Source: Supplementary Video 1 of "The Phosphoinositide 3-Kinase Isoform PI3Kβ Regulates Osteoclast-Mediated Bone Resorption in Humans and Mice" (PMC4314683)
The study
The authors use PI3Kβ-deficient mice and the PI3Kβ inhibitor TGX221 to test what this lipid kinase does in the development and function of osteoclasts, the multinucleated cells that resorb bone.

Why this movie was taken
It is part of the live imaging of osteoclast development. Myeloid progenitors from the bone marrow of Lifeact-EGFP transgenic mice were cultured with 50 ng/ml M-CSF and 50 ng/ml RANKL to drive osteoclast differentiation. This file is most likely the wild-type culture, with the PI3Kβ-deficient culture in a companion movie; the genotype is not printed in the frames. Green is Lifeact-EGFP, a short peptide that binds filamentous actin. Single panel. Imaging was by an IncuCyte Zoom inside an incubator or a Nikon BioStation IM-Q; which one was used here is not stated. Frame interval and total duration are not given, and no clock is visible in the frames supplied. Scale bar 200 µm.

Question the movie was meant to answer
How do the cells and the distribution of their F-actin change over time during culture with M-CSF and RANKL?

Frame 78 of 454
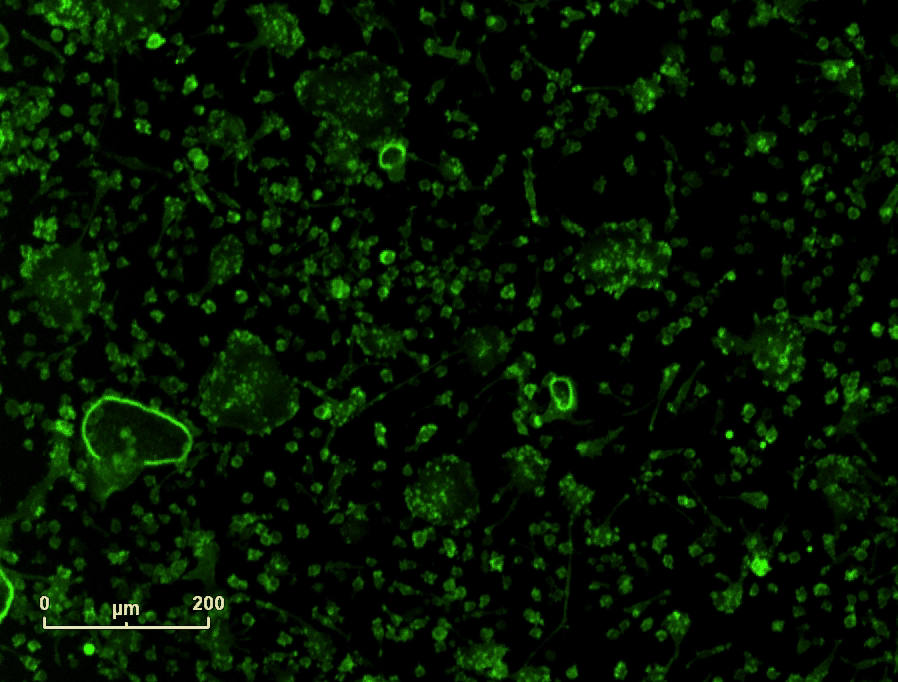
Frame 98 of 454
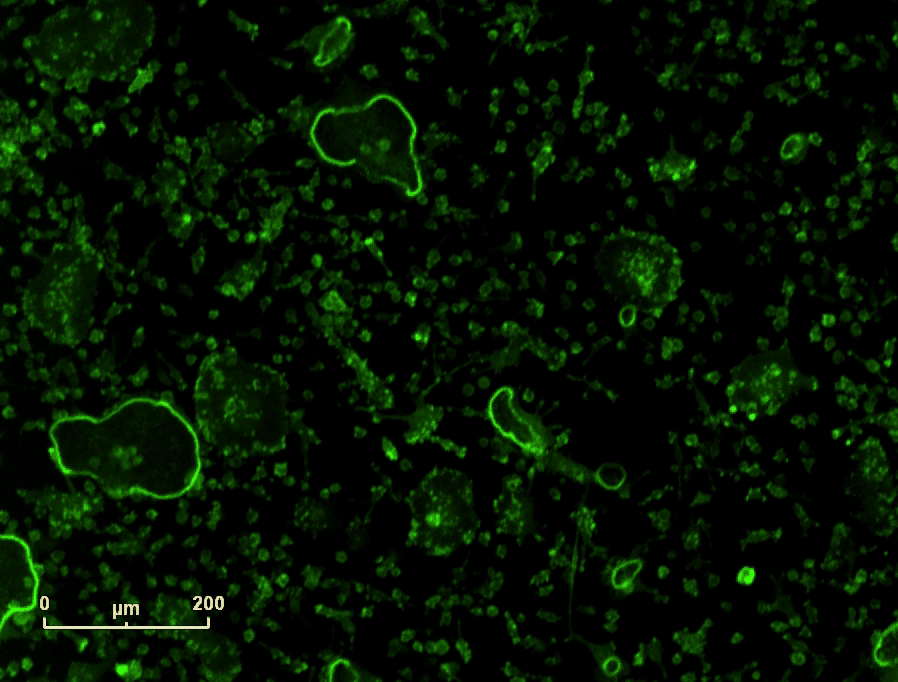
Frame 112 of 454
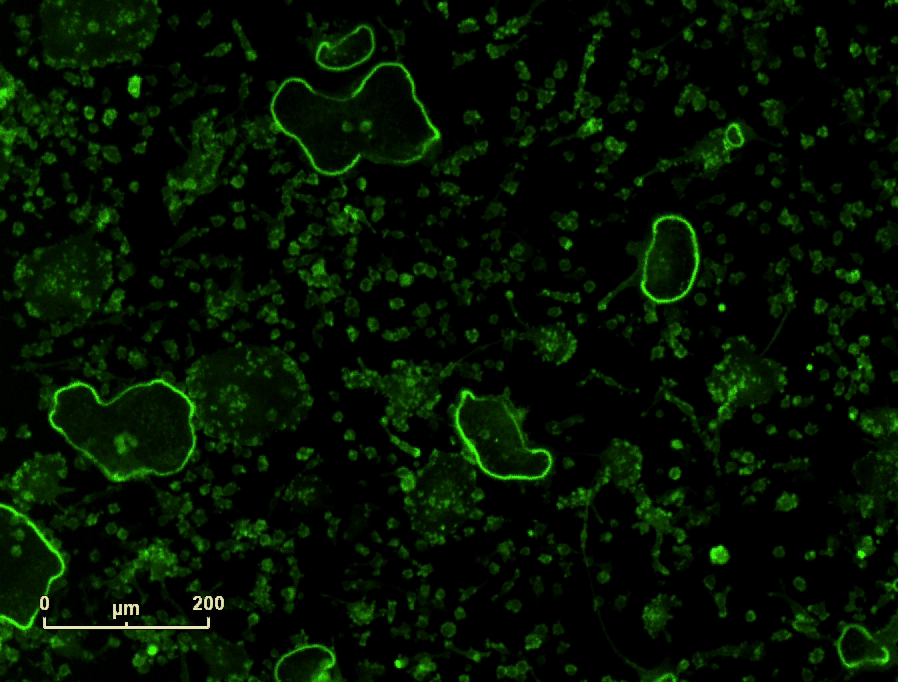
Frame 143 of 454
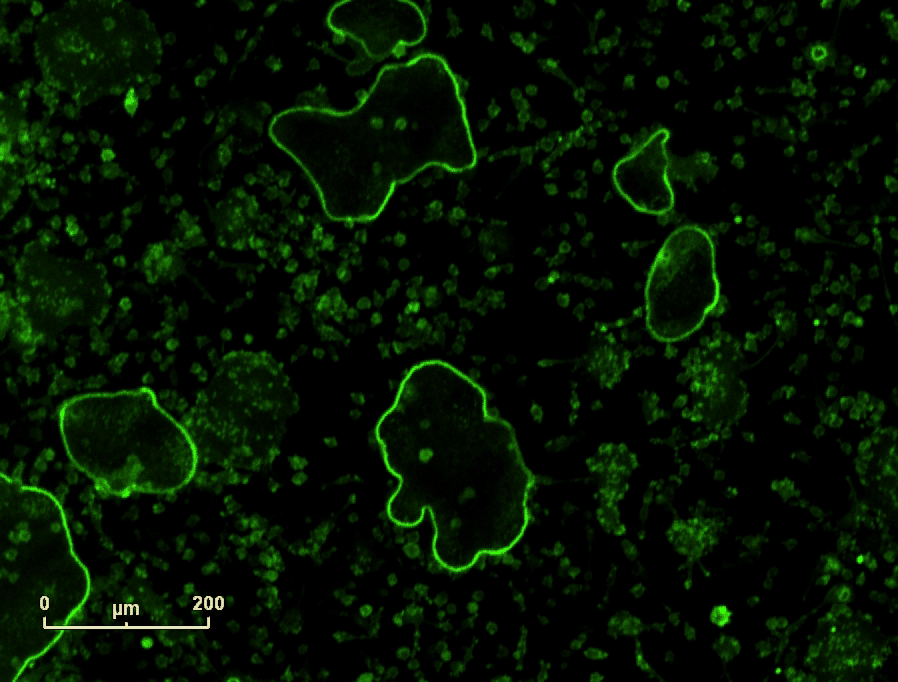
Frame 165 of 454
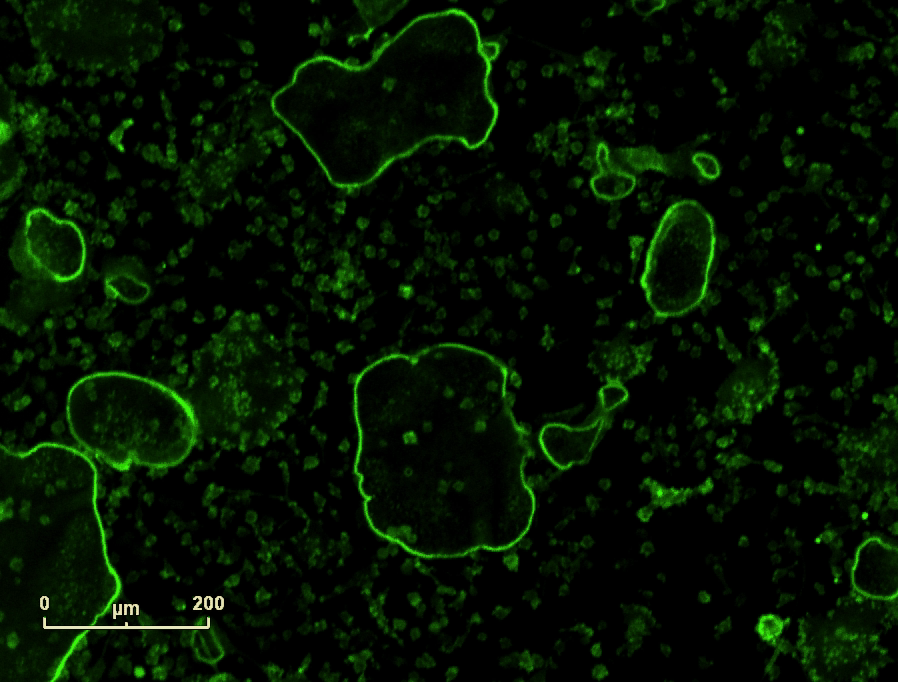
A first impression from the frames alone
Belted cells may collapse at a similar age after belt formation. Seen: large rings or belts become established at about frame 75 or before (corner and oval cells), 83 (upper), 99-107 (belted cell right of centre) and roughly 95-140 (giant). These cells collapse at about 231-239 (corner), 239-245 (upper), 256-264 (oval), 264-272 (right of centre) and 272-280 (giant). Ages at collapse therefore fall roughly between 140 and 190 sheet frames, and early belts tend to fail first. The survivors at frame 289 switched later (far left about 149, small far-right about 173, lower right later still), so they are younger than most cells that failed. Inference: an internal clock started by maturation or belt assembly could set lifespan, so the apparent wave of collapse would be a delayed copy of the wave of belt formation. Against this, punctate cells without belts collapse in the same window, so shared culture stress remains possible. Mature osteoclasts are known to have limited survival in culture, but a lifespan counted from belt closure is not explained by the background.

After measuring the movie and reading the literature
No fixed lifespan clock for actin-belted osteoclasts
Eight of 13 belted bone-eating cells in this film collapse or lose their belts in one late wave, but not at a shared age since belt formation, and four large cells with no belt, two of them in the presumed mutant well imaged in step, collapse in the same window.

The decisive experiments, staggered RANKL and fresh medium, cannot be run from a film, and one measurement here does favour age; what fails is the fixed timer.

Osteoclasts in this presumed wild-type well build actin belts, spread, and late in the film collapse. Of 13 belted cells followed, eight fail between frames 231 and 287 and five are still belted at 289, when the file becomes static. The collapses are real: belts retract, holes open and bright remnants condense over consecutive frames.

The first reader proposed that each cell dies a set time after belt formation. Full-rate frames move the starting points: the oval, upper and giant cells carry rings from 42, 52 and 56, and the giant's ring divides, shrinks and regrows. Other rings divide or regress without collapse. Belt closure is a poor zero. The reader's five cells fail at ages 159-218 from first ring or 157-188 from established belt, no tighter than shuffled pairings (p 0.43, 0.11; low power). Over seven datable cells the slope of collapse on onset is near zero, where a clock predicts one. One of the seven, missed by the reader, loses its belt at age 43-83. The far-left survivor is only about 143 frames old when the film ends, so it tests nothing.

Belts are not required for collapse. In the presumed mutant well, two large beltless cells collapse, at 248-250 and 284-288, and two beltless cells do so in the main well, at 247-248 and 262-264. All four fall in the window of the belted failures. Stage jitter shows that the wells were imaged in step (0.84 at zero lag), and small-cell signal falls late in both, though not at the same frame. Shared culture decline is the simplest reading; its cause is untested, and part of the dimming may be instrumental.

Several things speak against that reading. At each failure the belted cell concerned is older than about 80% of belted cells present (p 0.003-0.006). Several large mutant-well cells persist, and two new belts grow at 262-268, so the decline is selective. The age signal is absent within the reader's five (p 0.34-0.56) and weakens to p 0.11-0.13 when two beltless failures are entered at belt age zero, and age is confounded with size and fusion. Age-dependent vulnerability is possible, not shown.

The source paper says that rings persist until osteoclasts succumb to apoptosis; its figures 2, 4, 5 and 6 plot no collapse times. Similar cultures lose large osteoclasts by day 6 (PMC8314002). Only the per-cell dates and a weak ordering in one field are new.

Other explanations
(a) Strict clock from belt assembly: about 7%. For: established-belt ages of the reader's five span only 157-188. Against: over seven datable cells the slope of collapse on onset is 0.01-0.04 (a clock predicts 1); shuffling p 0.11-0.43 for the five; 1 of 7 fails at 43-83; 4 collapses need no belt.

(b) Age raises vulnerability, including age since fusion rather than belt: about 25%. For: rank test p 0.003-0.006; still p 0.02 without K, 0.006-0.02 without late formers, and 0.006 with G given its minimum age. Against: nothing within the reader's five (p 0.34-0.56); p 0.11-0.13 when the two verified beltless failures in main are entered at belt age zero, a harsh entry because living beltless cells are not in the risk set. Confounded with size, fusion and culture time; cells chosen after viewing.

(c) Size or overstretching as sole cause: about 5%. E about 77,000 px and B about 22,000 collapse, but D (about 7,800) collapses while H (about 9,500) survives (many outlines missed).

(d) Focus or display artefact: about 3% for the collapses, which retract over consecutive frames and leave holes; more plausible for part of the dimming. The static tail is an artefact.

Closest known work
Nearest: PMC8314002 (FRAMCO 2021; passages read). Same 50 ng/ml M-CSF/RANKL primary mouse cultures; large osteoclasts peak near day 5 and decline by day 6, 'likely reflecting apoptosis'. Differs: no per-cell lifespan in the passages read.

PMC2330067 (2008; passages read): osteoclast numbers stay high 2-3 days then fall, sometimes in waves of formation and death; a negative factor from mature osteoclasts is proposed. Differs: population counts, no belt or cell age.

PMC10703810 (2023; passages read): single-cell lifespan, fusion completion to fission or apoptosis, 134±42 h on control bone paper; short life on plastic. Differs: zero is fusion, other substrate.

PMC3332442 (opened): mature osteoclasts are short-lived and die quickly without supporting factors.

Left as new: only the per-cell belt and collapse dates, and a weak, confounded older-first ordering in one field. Searches found no lifespan counted from belt closure; that is not proof of absence.

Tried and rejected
Fixed age at collapse (slope, SD, shuffling): rejected as stated. Size as sole cause: D against H, incomplete segmentation. Automatic remnant count: trips on bright small cells, so times were read by eye. Whole-frame dimming as a death measure: could include imaging effects. One of three beltless failures used in a check (frame 229-230) was withdrawn: it enters from the lower frame edge and its origin is unseen; the test was rerun with two. First draft's 'no belted cells in sd2' corrected to one late edge ring. Frames 289-454 discarded.

